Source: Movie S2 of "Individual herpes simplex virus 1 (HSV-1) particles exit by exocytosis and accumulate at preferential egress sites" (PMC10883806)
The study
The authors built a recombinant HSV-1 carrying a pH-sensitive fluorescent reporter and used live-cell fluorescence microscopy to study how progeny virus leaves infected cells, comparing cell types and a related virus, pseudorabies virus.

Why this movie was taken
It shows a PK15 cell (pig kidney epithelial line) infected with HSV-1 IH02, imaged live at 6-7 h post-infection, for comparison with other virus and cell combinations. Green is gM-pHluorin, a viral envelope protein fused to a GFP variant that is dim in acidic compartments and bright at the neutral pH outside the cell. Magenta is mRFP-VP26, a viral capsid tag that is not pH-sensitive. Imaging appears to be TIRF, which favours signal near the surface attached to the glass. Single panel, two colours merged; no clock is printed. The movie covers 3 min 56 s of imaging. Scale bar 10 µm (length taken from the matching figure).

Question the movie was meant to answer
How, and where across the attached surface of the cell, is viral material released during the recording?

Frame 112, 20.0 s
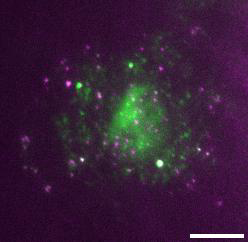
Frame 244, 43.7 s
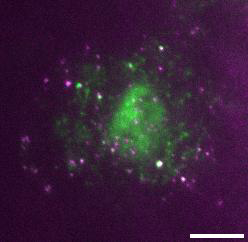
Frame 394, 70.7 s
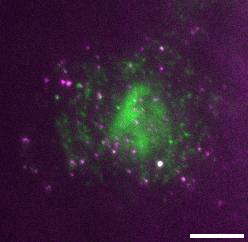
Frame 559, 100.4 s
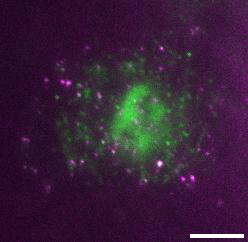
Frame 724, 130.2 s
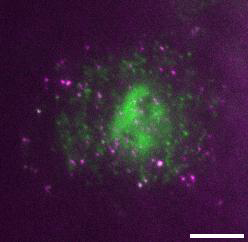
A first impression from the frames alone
VP26 jumps like a fusion but with little or no gM flash. Seen: a VP26 punctum arrives beside a bright one on the upper flank, brightens abruptly at 63.7 s without a clear gM flash, and both remain to the end. At the lower margin a second VP26 punctum settles and doubles at 90.5 s with only a small gM rise. The step and later immobility resemble VP26 behaviour at gM-positive fusions. Inference: these could be releases of virions with little functional gM-pHluorin, fusion from vesicles already near neutral, or tight docking without fusion. If they are releases, gM-based counts miss some.

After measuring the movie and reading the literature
Two viral capsids brighten with almost no flash
In one infected pig cell, two capsid-tagged virus particles abruptly became about twice as bright near the glass and then stayed put, as released particles do, but without the usual green flash, so the movie cannot say whether they got out.

The test that matters, whether these particles reached the outside, cannot be run: the movie has no surface label and no pH challenge, and only compressed merged colour. What follows is about resemblance.

An HSV-1 particle leaving a cell in this assay normally arrives as a capsid spot, pauses at the attached surface, and then lights up green as gM-pHluorin meets neutral medium. The first reader noticed two capsids that did everything but light up.

That is there. On the upper flank a dim capsid arrives at about 52 s and doubles at 63-65 s. At the lower margin a capsid signal arrives at 76 s, waits 14 s and doubles at 90-91 s. Both stay to the end. Selecting on capsid alone, 21 large lasting steps occur in this cell: 16 carry a normal flash, one is intermediate, and four are low in green, of which two are these events. Smaller steps fill the range between, so this is a tail and not a class.

The green channel does rise at both sites, but a compressed bright magenta spot acquires apparent green (simulation). The green-to-magenta ratio after the jump is 0.46 and 0.51, like docked virions before release and unlike 12 flash events (0.92-1.25). A normal flash is absent.

A weak one is possible at the lower site only. There 27 units of green bleach away in 45 s, within the flash range of 12-76 and just above all 79 windows on non-flashing spots (maximum 26.4). At the upper site the figure is 7, which 18% of control windows reach, and the added green is only at crosstalk level.

Capsid brightness cannot decide it. In TIRF a spot brightens by moving closer to the glass (established), and one similar docking step preceded a true flash by 12 s. The upper particle also hopped sideways by about 0.5 um. On the other side, neither particle flashed in the next 145-172 s. I put docking or approach at about 45%, low-gM release at 30%, and the rest on near-neutral vesicles or coincident and moving particles.

In Fig. 4C, made from this movie, both sites are magenta and uncircled. The text and the other exocytosis figures viewed use flash-selected events, as do related papers in the passages read. Movie S1 has no dock-then-jump counterpart.

What remains is modest: two events in one cell that flash-gated counting leaves out, with release unproven. Raw channels plus an ammonium chloride pulse or surface antibody would decide it.

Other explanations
1) Release of a virion with little visible gM-pHluorin: about 30% overall; near even for the lower event, ~15% for the upper. For: kinetics match flashes; lower bleaching green 27 (0 of 79 null windows reach it, max 26.4, so only just outside). Against: post-jump ratio stays in the docked range in both; upper shows no added green beyond crosstalk.
2) Vesicle already near neutral pH, fused or merely approaching: about 10%. Lower green rose in proportion to capsid (0.44 to 0.51), as this predicts, and such green would also bleach. Not separable.
3) A second capsid joining, or lateral movement of an already released, bleached virion: about 15%. For: the upper particle hops ~0.5 um and its final pixel was dark before; the lower site is crowded at frames 430-445. Against: no separate incoming spot at the jump; single-spot width 1.4-1.5 px afterwards.
4) Artefact: rejected for the capsid jump (local, lasting, drift <=0.35 px); accepted for most of the small green step.

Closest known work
Nearest: PMC4256261 (opened in part), PRV in PK15, same reporters. Same: transport, ~9 s pause, jerk, then immobility; mean capsid trace in Fig. 2F (not viewed). Differs: events selected by gM flash. What is left as new is only the description of 2 low-green capsid jumps.
PMC4959669 (opened in part): glycoprotein, L-particle and virion exocytosis, all by flash; no capsid-only class in the passages read.
PMC11023632 (opened in part): PRV in neurons, same criterion.
PMC11406995 (opened in part): HSV-1 with Rab6, same criterion.
PMC10002666 (preprint of the source; not opened).
PMC1876815 (chromaffin granules near the membrane before fusion, TIRF; abstract opening only): docked unfused cargo, not viral.
Searches 20, 21, 27-29 returned no report of capsid brightening without a flash.

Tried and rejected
'Both show a synchronous gM flash' (green step): rejected after codec simulation and capsid-only steps. 'Capsid step proves fusion': rejected, docking steps reach dM 66-90. 'Flash and no-flash are two separate classes': not supported; smaller steps fill the gap, and my 12 reference flashes were chosen for being green, so I added a capsid-only selection (21 steps). 'Bleaching green proves release at the lower site': weakened; 27 is just above the null maximum 26.4 and a neutral vesicle would bleach too. 'Repeats in Movie S1': rejected, no dock-then-jump case.

